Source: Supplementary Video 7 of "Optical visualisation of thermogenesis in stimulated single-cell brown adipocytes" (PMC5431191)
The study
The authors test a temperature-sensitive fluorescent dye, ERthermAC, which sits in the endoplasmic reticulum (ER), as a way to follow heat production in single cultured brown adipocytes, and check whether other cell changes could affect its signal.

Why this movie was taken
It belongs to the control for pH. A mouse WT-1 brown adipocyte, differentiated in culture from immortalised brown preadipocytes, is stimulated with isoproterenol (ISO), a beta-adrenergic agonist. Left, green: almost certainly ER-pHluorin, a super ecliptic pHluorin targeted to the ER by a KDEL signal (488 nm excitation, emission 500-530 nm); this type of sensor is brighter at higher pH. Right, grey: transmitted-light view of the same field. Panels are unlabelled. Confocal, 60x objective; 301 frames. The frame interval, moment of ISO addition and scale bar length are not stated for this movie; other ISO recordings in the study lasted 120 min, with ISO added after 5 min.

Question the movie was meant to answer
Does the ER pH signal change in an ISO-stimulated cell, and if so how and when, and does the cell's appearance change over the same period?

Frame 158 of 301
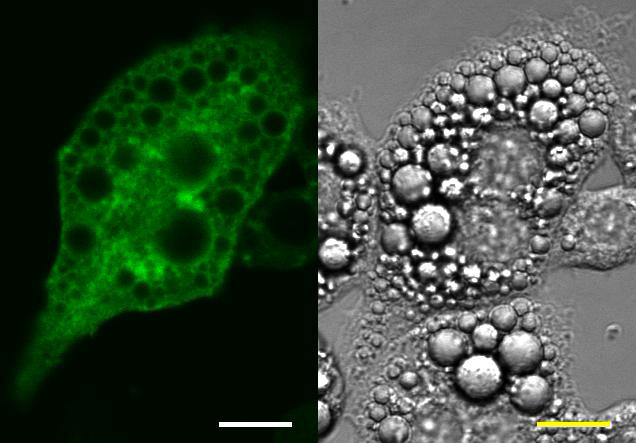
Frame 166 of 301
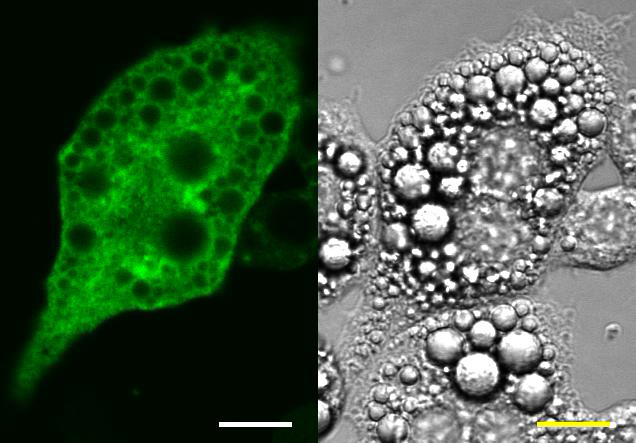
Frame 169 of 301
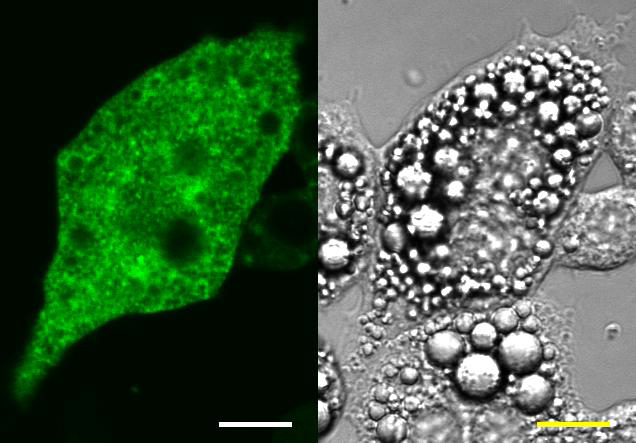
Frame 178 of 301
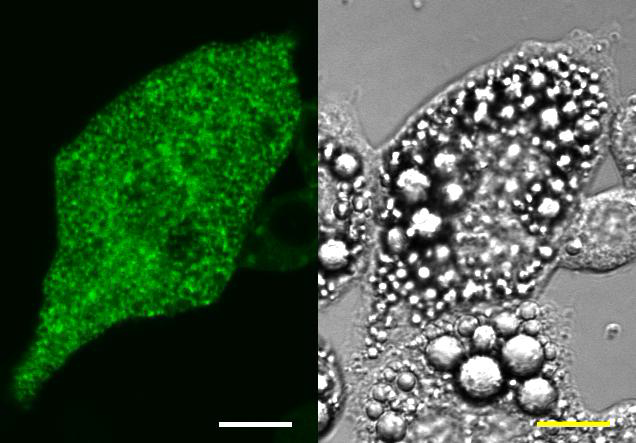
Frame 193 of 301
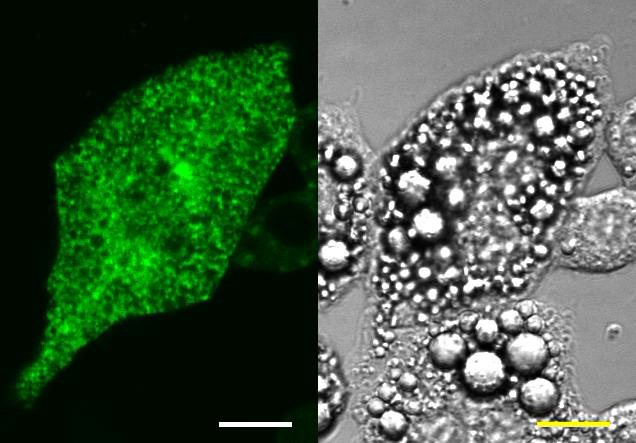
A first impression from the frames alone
Near-synchronous ER-pHluorin surge just before the nuclear and droplet voids close. After a slow dip and partial recovery, the ER-pHluorin signal jumps within a few frames to about 1.5 times its pre-addition level, then partly relaxes and stays high. At frame 166 the cell is already brighter while both nuclear voids remain open; by 169 the upper void and most droplet voids are closing. The dim neighbour shows no matching rise. Extra ER entering the section therefore does not easily explain the onset, and ER alkalinisation is plausible, perhaps linked to Ca2+ release and charge-balancing proton movement. A step this late and this fast looks like crossing a threshold rather than a graded response to agonist. Geometry probably inflates the later part. If real, the pH change falls in the same window in which an ER temperature dye would be read.

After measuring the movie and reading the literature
Sudden, cell-wide brightening of an ER pH sensor
About 50 minutes after an adrenaline-like drug, one brown fat cell's internal membrane network abruptly brightens, probably because it turns more alkaline as the cell changes shape; the authors already plotted and reported this same jump.

The deciding control, a pH-insensitive ER protein in the same cell, is missing, and this movie holds one labelled cell and one event. Within that limit the observation is sound.

After isoproterenol the cell's ER pH sensor dims slowly, partly recovers, then brightens from 62 to 96 grey levels between frames 164 and 168, against frame-to-frame scatter of 0.14. Of 76 tiles in the cell, 69 have risen by frame 165 and all 76 by frame 166. No wave is resolved.

Is it pH or shape? The jump at drug addition gives a model of pure gain: slope 1.28, no offset, every brightness class alike. Frame 165 looks similar: 1.11-1.14 in all classes. At 166 gain still dominates (slope 1.29) but dark areas already rise more (1.42 against 1.32), and by 168 added light is large. Void area scarcely falls until 167. The one neighbour jumped 25% at drug addition but changes only about 7% here, which excludes lamp, focus and bath.

Several measurements go the other way. Transmitted light starts changing within a frame of the onset, so the rise precedes void closure, not shape change as such. Fine texture drops during the rise, and ER pixels at their original positions relax to 1.11 times while former voids stay doubled. In the paper's ER-Tracker control several cells rise 1.4-2.6-fold, more slowly, although the mean is flat.

ER alkalinisation at the switch into the activated state remains the best account of the onset (0.7); geometry as its main cause gets 0.25. Cause and mechanism are untested here. The sustained plateau is a mixture that I cannot divide, because image registration degrades.

The source paper reports this. Fig. S16 plots and shows the same cell, and the text gives a rapid rise to pH 8.1, in step with morphology, ERthermAC and JC-1, from five stimulated cells. Its calibration slope approximately reproduces the spike from the movie, and inferred 20-second frames reproduce its timing. It also tests the consequence for the temperature dye, 8.5%. The nearest other paper opened, from the same group, images this ER probe beside ER calcium and mitochondrial potential: ER pH rises as ER calcium falls, and the ER fragments in the next phase. Its authors doubt that calcium release itself sets ER pH, so the first reader's charge-balance mechanism is unsupported here.

What is left is a small caution: a plateau read from one wavelength in a cell that has changed shape may overstate pH.

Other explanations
1. Shape change or ER redistribution into the optical section is the main cause of the onset (0.25). For: transmitted light changes from 165-166; offset grows from 1.8 to 16.8 over 165-168; texture falls; voids gain 2x; several ER-Tracker Green cells in Fig. S14B rise 1.4-2.6-fold although the mean is flat. Against: near-pure gain at 165, all brightness classes alike; little void change to 166; plotted ER-Tracker rises take about 8-20 min, against about 1 min here. For the sustained plateau I give geometry about even odds of being the larger part.
2. Drift, refocus, lamp or display scaling (0.02). Neighbour nearly flat, background constant, lower cell's transmitted image unchanged at 164-166. The transmitted dimming at 150-163 is not followed by green.
3. Loss of viability or of membrane barrier, letting bath pH into the ER (0.05; overlaps the best explanation, since it too would be alkalinisation). For: abrupt, lasting, ER becomes granular. Against: probe retained for about 65 min more. No viability dye, so untested.
4. Bleaching, spliced or repeated frames: not the cause; the change is upward and no duplicate frames were found.

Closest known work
PMC5431191 (opened, source): same cell, same trace, same pH interpretation; does not separate gain from geometry.
PMC5518710 (opened, same group, WT-1 cells, same ER-pHluorin design, ISO): ER pH rises in phase 1 as ER Ca2+ falls, without a remarkable pH rise in phase 2, when the ER fragments; mito-pHluorin rise precedes ERthermAC fall. It already has the two-colour ER Ca2+ and TMRM experiments the reader asks for, plus thapsigargin and a mito-EGFP control for mitochondrial shape. Differs: baseline ER pH 7.6; no pH-insensitive ER control found in the passages read; in the present cell rise and fragmentation fall within about 3 frames.
PMC2668765 (title and opening only): rapid ER fission in stimulated neurons, a resemblance only.
Left as new: only a measured caution that added light grows after the first frame or two, in 1 cell.

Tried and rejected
Travelling wave: none resolved at this frame rate (R2 0.06). Duplicate frames or saturation: none that matters. Transmitted-light dimming at 150-163 as an optical artefact: green does not follow. Pure-gain model through the peak: fails after 165-166, offset grows. Late gain/offset split: unreliable because registration degrades, so not used for a firm claim. Ordering ERthermAC and JC-1 against shape change in Videos 2 and 4: ERthermAC starts with it, JC-1 (60 s frames) shifts a few minutes before its peak; 1 cell each, different sensors, so no order is claimed. Frame 301 is a decoding fault and was excluded.

